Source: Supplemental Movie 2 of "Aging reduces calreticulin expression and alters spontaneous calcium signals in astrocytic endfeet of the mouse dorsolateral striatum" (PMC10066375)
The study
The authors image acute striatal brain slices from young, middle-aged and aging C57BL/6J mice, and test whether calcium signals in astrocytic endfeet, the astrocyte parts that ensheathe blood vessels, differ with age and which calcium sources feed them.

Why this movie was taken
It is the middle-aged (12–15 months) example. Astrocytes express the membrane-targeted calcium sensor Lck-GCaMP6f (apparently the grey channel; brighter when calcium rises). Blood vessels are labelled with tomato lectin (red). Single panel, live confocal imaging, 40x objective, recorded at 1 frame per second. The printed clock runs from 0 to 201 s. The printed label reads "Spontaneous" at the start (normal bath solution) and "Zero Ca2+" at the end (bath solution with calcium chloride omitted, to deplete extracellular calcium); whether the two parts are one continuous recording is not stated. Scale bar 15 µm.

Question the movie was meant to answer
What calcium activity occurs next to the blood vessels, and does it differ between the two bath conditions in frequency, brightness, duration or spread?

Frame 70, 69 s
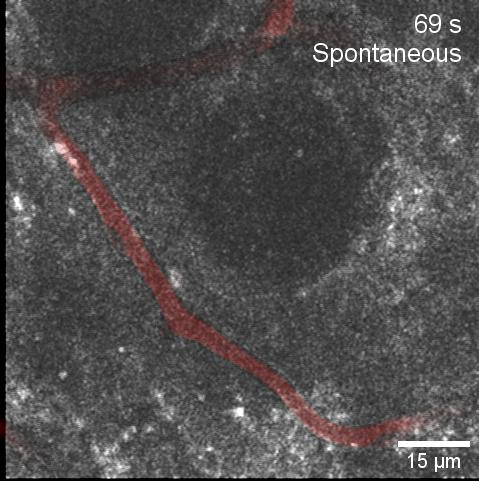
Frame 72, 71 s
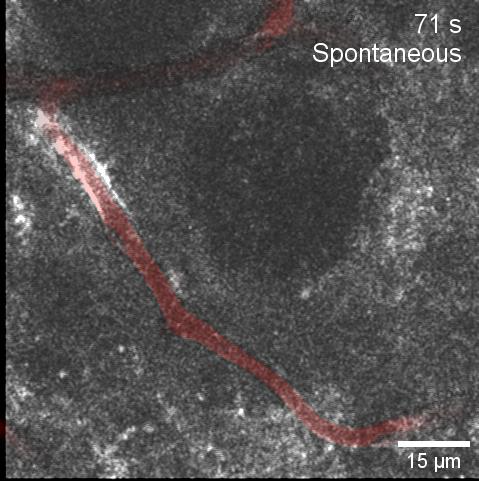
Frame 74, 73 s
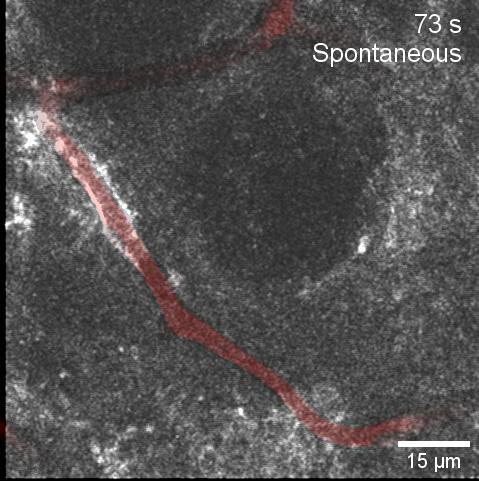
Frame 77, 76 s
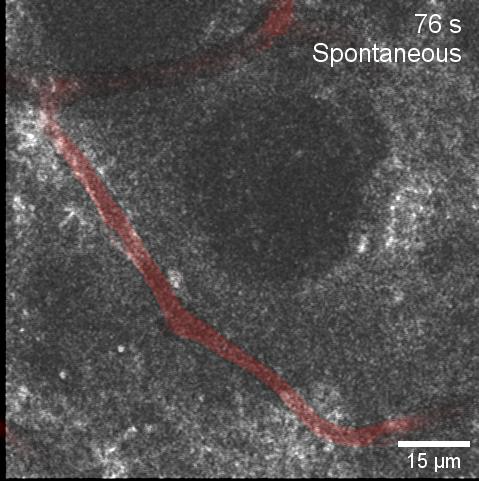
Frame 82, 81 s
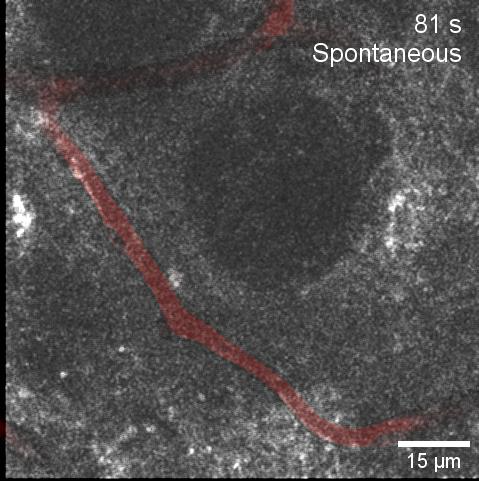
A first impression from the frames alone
A persistent initiation site on the wall works in both baths. Seen: the second wave (69 s) and the zero-calcium wave (150 s) start at the same stretch of wall, and the third (81 s) starts within about 5 µm. At 150 s it stays local for about two seconds before spreading. Inference: a fixed cluster of release sites, a store-membrane contact, or the entry point of an out-of-plane process may act as pacemaker. That it persists without bath calcium favours stores. The first wave started elsewhere, so it is not the only site.

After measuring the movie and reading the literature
Two calcium waves share one endfoot starting stretch
On one capillary in a brain slice from a middle-aged mouse, 2 of 9 calcium rises on the surrounding astrocyte sheath, one before and one after calcium was left out of the bath, began about 1 µm apart, but two matches of this kind can happen by chance and the cause was not tested.

The tests that matter come first. To call this stretch of sheath a pacemaker, its reuse must beat chance, and the rise must begin on the wall itself. Chance is not beaten: 2 of 9 rises on the limb start there, and random placement gives a cross-bath match within 1 µm in 14-18% of runs for the large waves, 64-73% for all events. To call it a branch entry point, an off-wall rise must come first. In a hand-placed spot it does, both times, but a search of the whole off-wall band does not confirm it there (p = 0.054 and 0.107). So the cause cannot be told from this movie.

The observation itself stands. The first bright patches at 69 s (normal bath) and 150 s (zero calcium) are 1.2 µm apart, and the second stays small for about three frames before spreading. Drift, repeated frames and brighter label do not explain it: the spot lit late in the 18 s wave and stayed dark at 119-121 s. The 81 s event lies 5.9 µm away and is a different point.

The first reader missed a second stretch, about 26 µm along, used at 18 s and 119 s, one event in each bath, 3.1 µm apart. At 18 s a branch-like patch was lit three seconds earlier; at 119 s patch and wall rose in the same frame, and the band search there fails (p = 0.18). Across the limb, 4 of 9 events pass that search, so entry from outside the wall happens on this vessel, though not shown at the reported site.

In the aging movie, 4 of 5 starts in one sheath domain fall within 3 µm, three in normal bath and one in zero calcium; the fifth, also in zero calcium, starts about 11 µm away. The young movie is unclear.

The paper counts peaks that initiate at a given ROI and marks initiation areas on this very vessel in Fig 1b, by my reading not at the 11-12 µm stretch. Store dependence is its CPA result for vessel averages, and calcium was only omitted from the bath, so one site adds little. Fixed hotspots in endfeet are published for cortex (PMC4632942), as is spread from endfoot hot spots (PMC7758506).

Verdict: observation true, cause undecided, a small new striatal case of a known kind.

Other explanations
1. Chance reuse. For: 2 of 9 events only; 14-18% or 64-73% by counting rule. Against: 4 of 5 starts within 3 µm in an aging-movie domain. About 30%. 
2. Pacemaker cluster (release sites or store contact) on the wall. For: 1.2 µm match, 2 s local hold, no significant off-wall lead at this site, published cell-autonomous hotspots in endfeet. Against: hand-placed spot rises first; 7 of 9 events start elsewhere; nothing molecular imaged. About 27%. 
3. Brighter label crossing threshold first. Against: in the 18 s wave the site lit about 2-3 s after the start and it stayed dark at 119-121 s. About 2%. 
4. Splice, drift, overlay. Against: a check. About 1%. 
Stores: persistence in zero calcium is weak evidence at one site, since CaCl2 was only omitted and no chelator is named in the passages read; the paper's CPA result concerns the population of vessels.

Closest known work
Nearest opened: PMC4632942, awake mouse visual cortex: astrocyte calcium hotspots denser in somata and endfeet than in processes, shared by spontaneous and evoked activity in 15 of 37 cells, still clustered in tetrodotoxin in 14 of 19. Same: fixed active spots in endfeet. Differs: event probability, not start points; cortex; no calcium-free bath. Left as new: a start stretch used once in each bath on 1 striatal vessel. 
PMC7758506 (opened): whisker stimulation triggers hot spots in arteriole endfeet from which calcium spreads; authors suggest local channels or organelles. Differs: evoked, no reuse across baths. 
PMC10066375 (source, opened): marks initiation areas on this vessel, counts repeats per ROI. 
PMC11089000 and PMC10278990 (search abstracts only): signals begin in distal processes and reach the soma; not endfeet.

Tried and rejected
My earlier claim that an off-wall rise 'came first both times' at the reported site: reduced to a hand-placed-spot result after the unbiased band search gave p = 0.054 and 0.107. My earlier statement that aging domains simply recur: narrowed to 4 of 5 starts, with one at 52.5 µm. Brightness bias and processing artefacts rejected. The 81 s event as the same site rejected, 5.9 µm away. A single early baseline for the 81 s event failed because of the 69 s afterglow and was replaced. Needed and not possible here: faster or volume imaging, store markers, more events at this site.

